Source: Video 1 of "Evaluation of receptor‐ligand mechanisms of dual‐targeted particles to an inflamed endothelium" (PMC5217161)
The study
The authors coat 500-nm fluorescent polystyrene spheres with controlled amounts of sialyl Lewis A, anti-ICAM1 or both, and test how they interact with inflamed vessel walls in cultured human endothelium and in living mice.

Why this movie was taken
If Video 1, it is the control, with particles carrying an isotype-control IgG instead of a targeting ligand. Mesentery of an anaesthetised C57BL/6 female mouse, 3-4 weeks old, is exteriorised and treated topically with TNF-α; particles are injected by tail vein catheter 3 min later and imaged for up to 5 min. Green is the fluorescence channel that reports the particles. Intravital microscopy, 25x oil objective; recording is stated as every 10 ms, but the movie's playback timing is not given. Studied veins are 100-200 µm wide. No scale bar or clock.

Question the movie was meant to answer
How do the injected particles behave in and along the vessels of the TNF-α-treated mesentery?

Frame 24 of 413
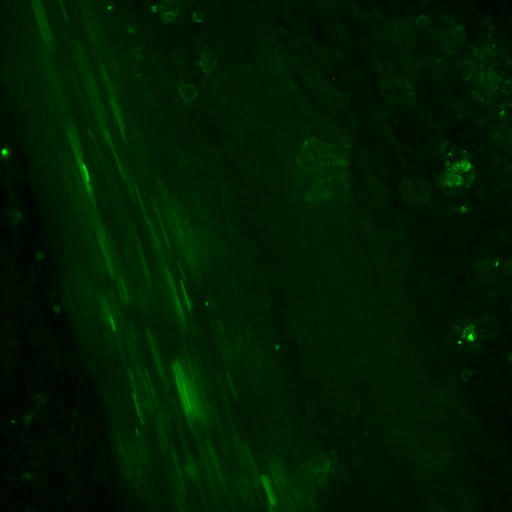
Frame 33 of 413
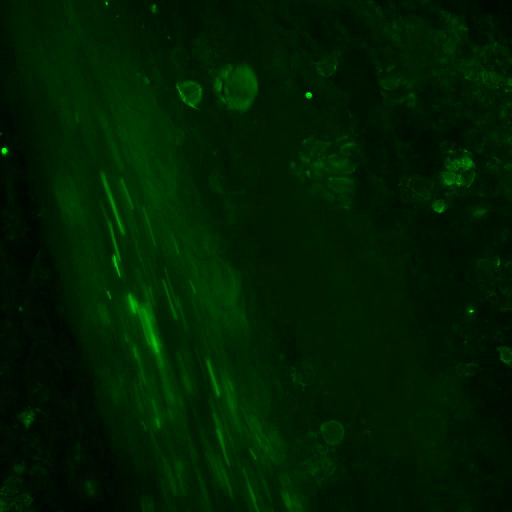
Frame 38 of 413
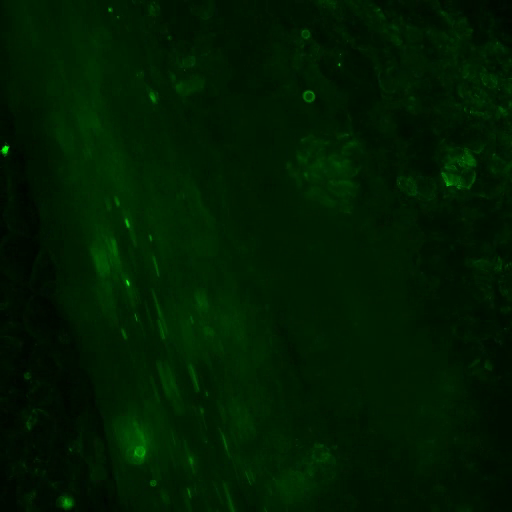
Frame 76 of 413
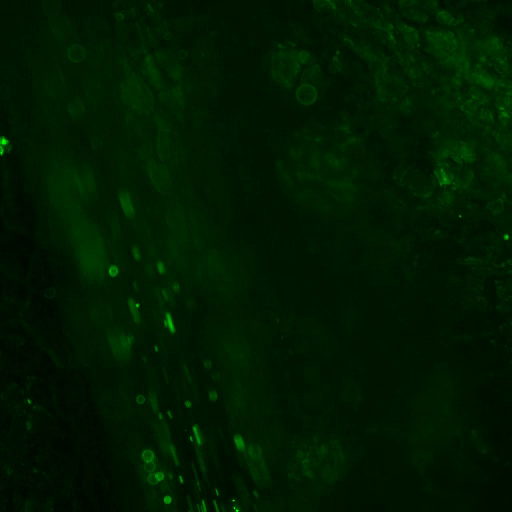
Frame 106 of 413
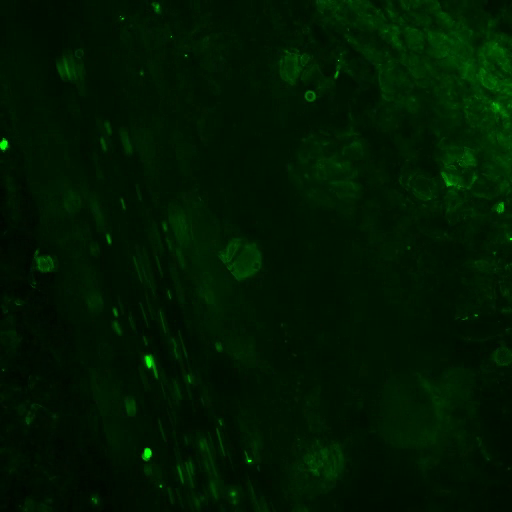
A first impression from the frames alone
Lasting capture clusters in a transient slow-flow episode and does not resume when flow recovers. Frames: streaks shorten until the bodies in the lumen around frames 69-76 are nearly round discs. In this window the pair stops (by 54), an outer-wall ring is held (about 72) and creeping pieces merge with it (by 80). Streaks then lengthen, and the notes record almost no new lasting retention except a small dot (about 104). Known: adhesion depends strongly on shear and contact time. Inference: a brief dip in venous flow, more than ligand density, may have set which particles were kept. If so, pooled adhesion counts in such experiments would partly report flow pauses. Focus also moved in this window and more spheres were present, so both confound the timing.

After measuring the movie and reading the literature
Apparent flow pause coincides with a focus shift
In one mouse vein the streaks left by injected beads shorten for a while and one clump of beads settles at about that time, but the focus drifted over the same frames and a later focus drift shortened the streaks nearly as much with no new clump, so the movie does not show that slower blood flow made the beads stick.

The claim is that blood flow in the vein briefly slowed, that beads stuck during the pause, and that sticking stopped when flow recovered. It needs an independent measure of flow and a capture rate compared at matched focus. Neither could be obtained here, and the one focus control available came out against it.

Streaks do shorten and lengthen: the longest tenth exceed their width by 25 px at frames 24-35, 10 px at 54-65, 6 px at 70-73 and 19 px by 125-149. A ring-shaped body is held near (147,455) from about frame 72; others creep into it and form a clump that persists to the end.

The difficulty is focus. A static body outside the vessel acts as a gauge: its defocus ring grows from 1 px to 9 px at frame 54 and 13 px at 69-72. At frames 345-348 focus slips again, and the streak measure drops from 21-27 px to 13-14 px before recovering. At the same defocus the early episode reads 11.5-17.4 px. Most of the shortening therefore needs no change in flow. Against this, the bottom of the dip (7 px) is deeper than the control, frames 102 and 108 still read 13 px with a small ring, and the gauge is noisy. Tissue movement could also have altered focus and flow together.

Focus misdates captures too. The pair brightens as the plane moves at 54, fades when it returns, and sharpens again at 346. The lobed body sits outside the vessel. Of four lasting sites, only one, the clump, is securely new and dated to the dip; the small dot arrives around 100-104, when streaks have largely recovered. Bodies joining one clump are not independent captures. Brief contacts continue later.

Brief stalls peak at 66-81 and fall by 130 while bright bodies stay plentiful, which favours a flow effect. But frames 36-53, before the dip, gave as many stalls as 82-104, so overlapping traffic contributes.

The background label is probably wrong. Figure 2A panel B appears to show this same vessel, and file order makes this Video 2, Particle B, for which low-level rolling and arrest are reported. The apparent IgG movie shows no dip and no accumulation, but is short; 0 of 5 other movies repeat the episode.

That lower shear favours targeted-particle binding is known (PMC4741872). The source paper pools its counts. The causal reading is not supported, and focus is the leading explanation. A fixed focal plane with a simultaneous flow measurement would decide it.

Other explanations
1. Real transient slowing that promoted retention (about 20%). For: deepest dip beyond the calibrated focus effect, short streaks at 102 and 108, more stalls at 66-81 (0.75 per frame). Against: focus reproduces the shoulders; only 1 of 4 lasting sites securely dates to the dip; merging bodies are not independent captures; stall rate before the dip equals that at 82-104. 2. Real slowing, for instance from the 200 microlitre bolus or tissue movement, but retention set by supply of large aggregates early on (about 15%). For: bright bodies fall from about 20-25 per frame to about 5 by 250-300 and the clump grew from several large ring bodies. Against: supply was still high at 105-149 when stalls had fallen. Cause of slowing is untested. 3. Exposure, frame-rate or splicing change (about 5%). No near-duplicate frames or abrupt brightness step after the opening arrival in sampled frames; timing unknown.

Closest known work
PMC4741872 (opened): anti-CD146 nanoparticle binding to tumour endothelium falls as wall shear stress rises from 0.5 to 10 dyn/cm2, depending on coating avidity. Same: lower shear favours retention. Different: controlled flow, other ligand, no transient in one vein. What would be left as new is only that a brief natural pause in a living vein sets lasting retention, and this movie does not establish it. PMC5217161 (opened): same data, pooled counts. PMC7237145 (search abstract only): 200-nm targeted particles under high wall shear. PMC3563567 (search abstract only): ICAM-1 liposomes under static and shear conditions. Three searches gave no direct match, a limited search.

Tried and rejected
Drift and repeated frames: small drift after frame 36, no duplicates. Uncorrected streak length gave a dip, but width rose in the same frames, so width was subtracted and objects split by width. A first ring-radius estimate failed and was replaced by a centre-searching fit, which still flips between radii in some frames. A first cross-movie script produced no output and was replaced. Stationary detection at low threshold was swamped by streak overlap; a higher threshold was used. Following single bodies between frames was not attempted because the frame interval is unknown. No tool calls remained for a further focus-matched test of stall rate.

